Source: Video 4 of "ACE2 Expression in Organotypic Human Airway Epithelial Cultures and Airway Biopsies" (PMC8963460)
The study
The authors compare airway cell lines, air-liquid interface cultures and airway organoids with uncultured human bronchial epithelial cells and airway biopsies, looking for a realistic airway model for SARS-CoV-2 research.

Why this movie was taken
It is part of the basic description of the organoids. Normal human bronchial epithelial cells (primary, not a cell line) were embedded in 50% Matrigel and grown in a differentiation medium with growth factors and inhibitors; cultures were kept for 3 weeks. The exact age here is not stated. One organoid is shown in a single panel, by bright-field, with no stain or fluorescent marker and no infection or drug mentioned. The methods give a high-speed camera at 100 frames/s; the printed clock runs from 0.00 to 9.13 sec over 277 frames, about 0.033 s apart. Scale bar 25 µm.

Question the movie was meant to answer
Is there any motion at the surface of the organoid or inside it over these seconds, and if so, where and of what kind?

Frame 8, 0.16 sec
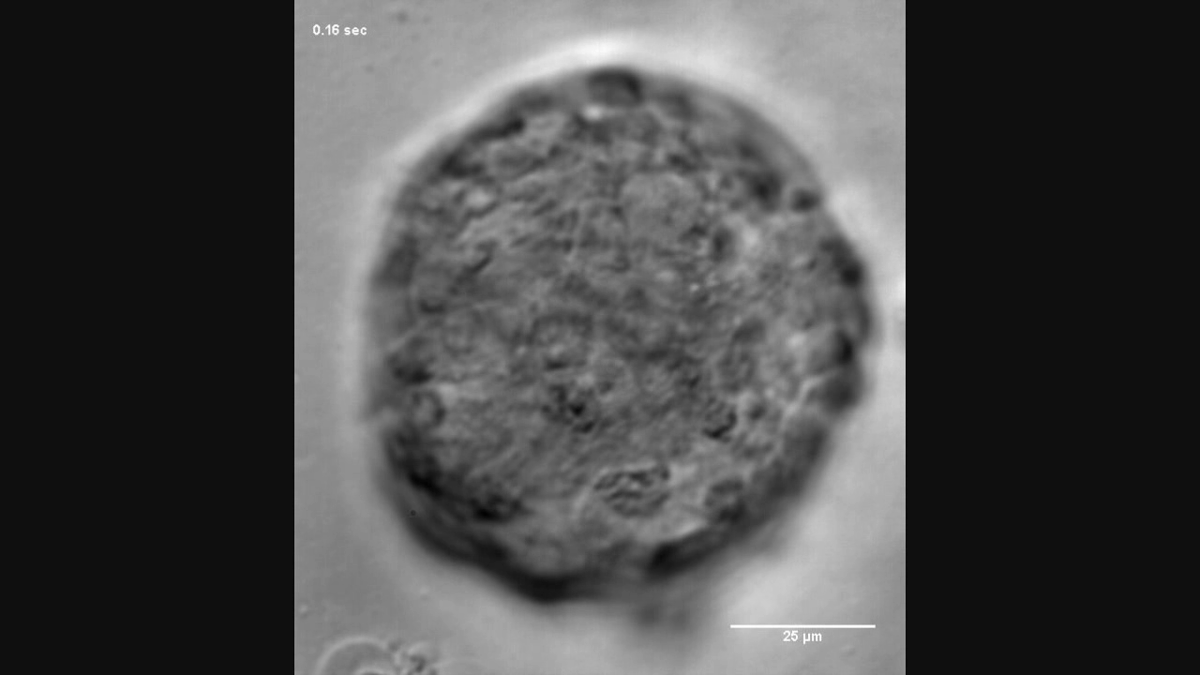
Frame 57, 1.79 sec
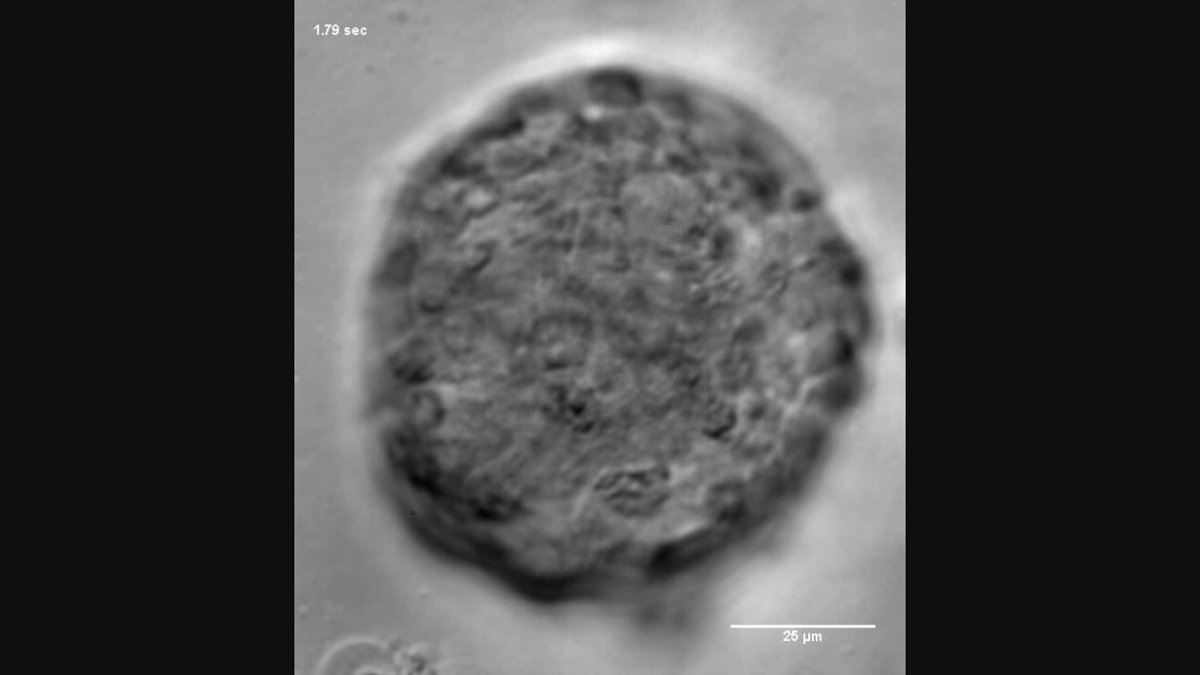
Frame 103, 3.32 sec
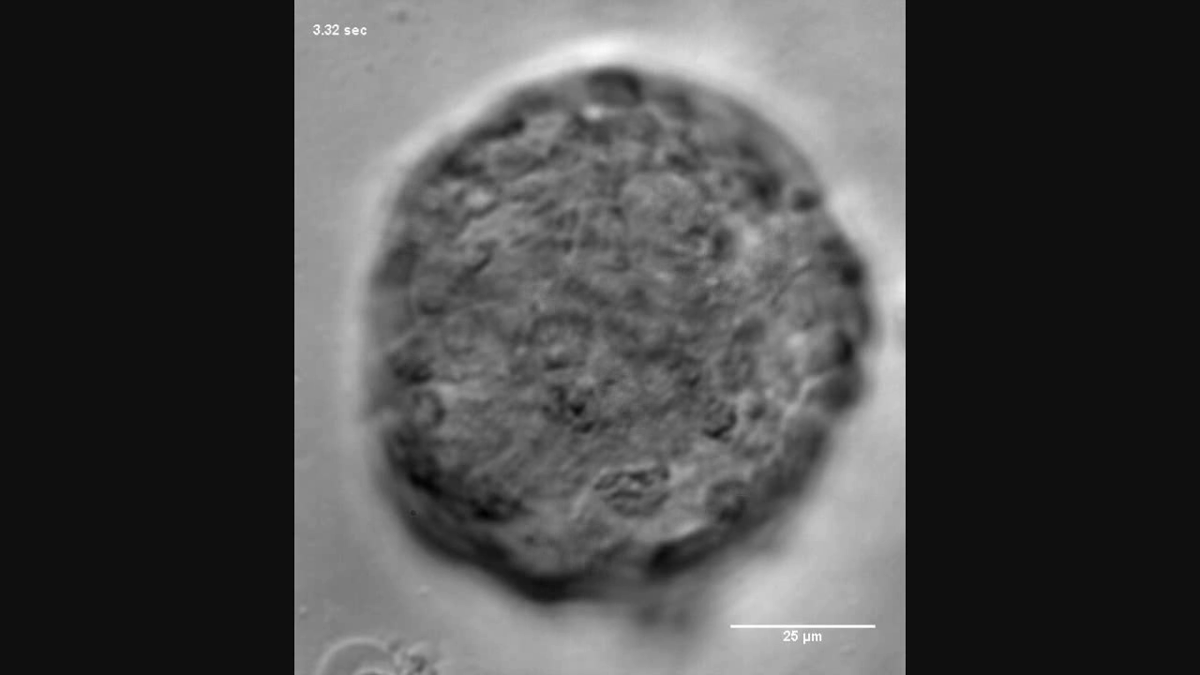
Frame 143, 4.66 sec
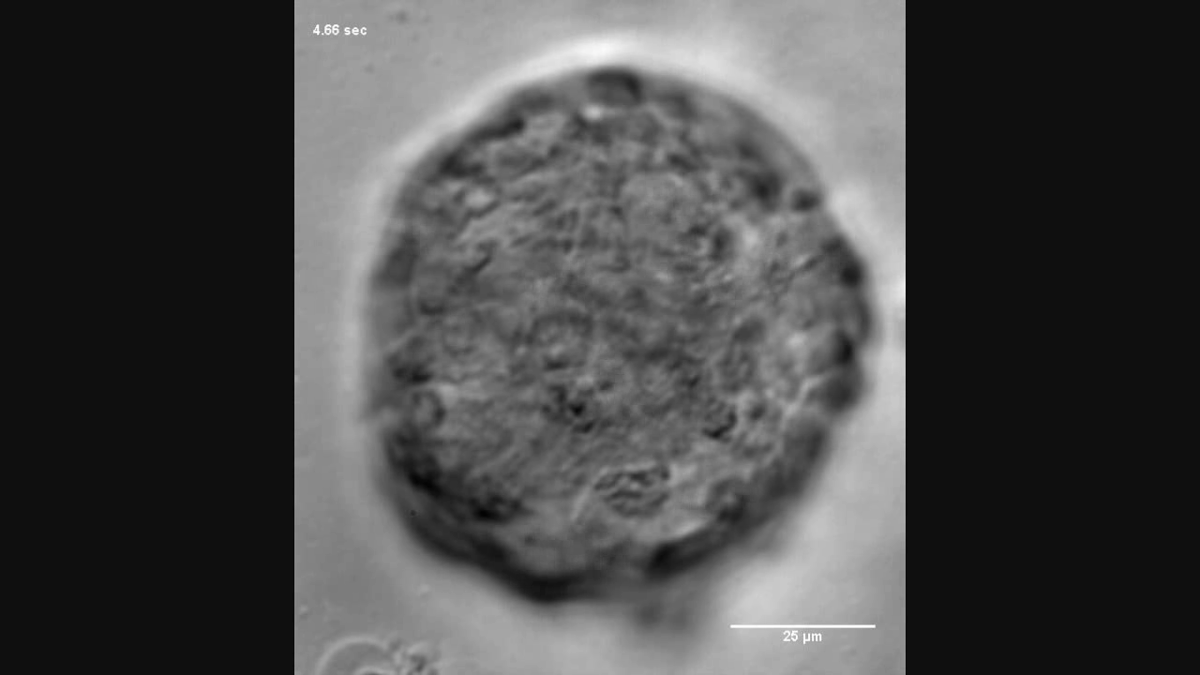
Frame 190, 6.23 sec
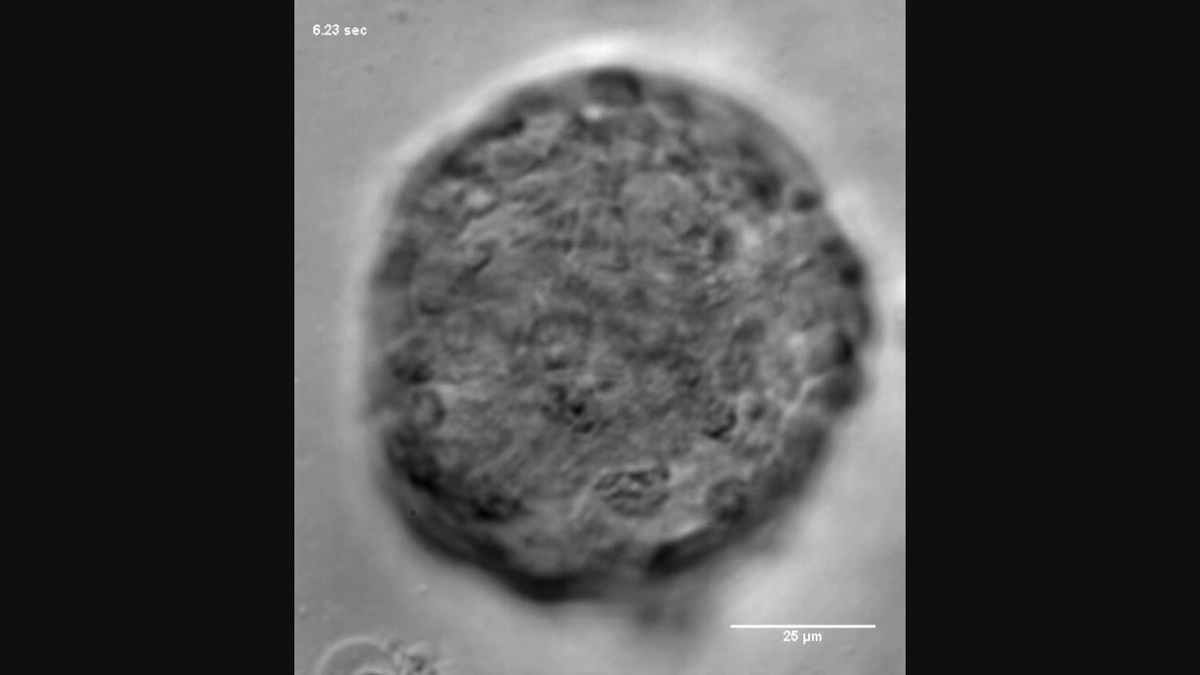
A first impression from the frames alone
One tuft fades and recovers while apparently keeping its phase. Seen: the kymograph shows regular dark marks that weaken strongly from about frame 107 to 120, are irregular for the next few beats, and are regular again by about frame 139. Also seen, by eye only: the strong marks before and after the gap are separated by close to a whole number of periods (about six). The notes left the cause open. Inference: a kept phase would favour a running beat that lost amplitude, tilted out of focus or lost coherence between cilia, over a full stop and restart at an arbitrary phase. Several marks during recovery also look differently shaped from the usual ones, which would fit some cilia of the tuft rejoining out of step. A chance phase match cannot be excluded from one event.

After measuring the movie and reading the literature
Cilia kept moving through an apparent pause
In one lab-grown human airway ball, one spot of a beating tuft of cilia faded for about two beats, but it never became still and the edge of the same patch kept beating, so the tuft did not stop; whether its timing was truly kept cannot be settled from this one event.

The test that the first reader asked for came out against the stated reason. If phase survives such lapses, many lapses should show it. Across 23 lapses in this movie and Video3, 7 kept phase within 0.2 cycle, no more than the 40% expected by chance, against 163 of 179 control points. The lapses are not independent and come from less regular patches, but phase match cannot carry the argument.

The fade itself is real, once, in one tuft. The patch beats at 4.49 Hz. In frames 110-119 its best spot moves 17.7 grey levels against a usual 37.1, the lowest of 250 windows, and recovery is uneven to about frame 144. Marks on either side are 40.2 frames apart, 6.0 periods. Closer to the gap, the core has advanced 0.13-0.21 cycle, more than its usual wander, and returns to trend by about frame 145. So phase is kept only roughly.

The conclusion, a running beat rather than a stop, still stands for this tuft on other evidence. The core was not still: static rim varies by 1.1 levels, at most 7.6, in the same frames, and weak strokes appear at 112 and 118. Filtered amplitude alone would not show this, since a simulated full stop can read up to 0.30. Two of two edge spots, 2-4 µm away, keep 0.94-0.98 of their amplitude through the gap, and core and edge stay locked over the movie. Against a perfectly steady edge, one of the two dips to 0.38 at frame 123, just after the gap. The disturbance may therefore have involved different parts at different times.

Light, contrast and registration are flat. The fade nearly fills one 12-frame compression block, but its texture and frozen-pixel fraction are in range, and the core is weak before the block starts and full-strength within it. A slip of the neighbouring patch depends on the filter.

Untested: whether core and edge are one cell, the cause, and whether stroke size, tilt or coherence changed. Dips are common elsewhere: 15 of 19 regular spots here, 5 of 6 in Video3, 3 of 4 in Video2; Video1 could not be scored.

The paper says only that cilia beat. Chlamydomonas flagella show brief attenuation beside a steady partner and amplitude and phase noise. This is an ordinary fluctuation of a known kind, in a new setting.

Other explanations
(a) Whole tuft stops and restarts: edge spots beat through, core still moves; ~3%. A stop of some core cilia, re-entrained by neighbours: not excluded, ~15%.
(b) Focus, light or stage: static controls flat; ~2%. Local tilt or local defocus of the core cilia: not testable in one plane, it is part of the best explanation.
(c) Compression of one 12-frame block: timing fits, but texture and frozen pixels are in range, the edge moves, frame 120 is full-strength in the same block and the core is weak from 107-108, before it; ~5%.
(d) Chlamydomonas-like slip, faster attenuated beat for whole extra beats: a phase advance is seen, but core and edge count the same six cycles; ~5%.
(e) Slip against the upper-right neighbour: ~0.9 cycle in some filter/region choices, absent in others; not supported.
(f) A disturbance passing from core to outer edge: edge spot minimum at 123 follows core minimum at 115; one event, no test of travel; ~10%, compatible with the best explanation.

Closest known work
Nearest opened: PMC3973360 (passages). Same: one oscillator attenuates for a few beats beside a partner that carries on, then lock resumes. Differs: alga, two flagella, faster beat and whole extra beats; here no extra beat and a 0.13-0.21 cycle shift. Left as new: only the setting, one partial lapse in a human airway organoid tuft. PMC7616081 (opened, passages): amplitude and phase noise and recovery in single algal flagella; differs, no tuft. PMC9940908 (opened, passages): local synchrony and frequency patches in zebrafish nose, same-cell cilia share frequency; no brief lapse in the passages read. PMC12242449 and PMC4518617: abstracts only, not opened. Ten searches used at most; no human airway tuft lapse with measured phase appeared in the titles and openings.

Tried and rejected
Kept phase as a general mark of such lapses: failed, 7 of 23 lapses within 0.2 cycle against 163 of 179 controls; binomial p against chance 0.88. Caveat: these lapses come from few spots, some adjacent, in patches where two rhythms may mix, and phase fits near low amplitude are noisy, so they are not 23 independent events. Steady-neighbour search around those lapses found 'steady' pixels for all 23, so it does not discriminate and is not used. Compression, light, focus and registration: rejected as above. Neighbour slip: not robust. Amplitude coupling core-neighbour: one of nine choices exceeds its null (0.30 against 0.27). Video1 could not be scored. Needed but impossible here: 100 frames/s original, longer recording, two focal planes, calcium signal.

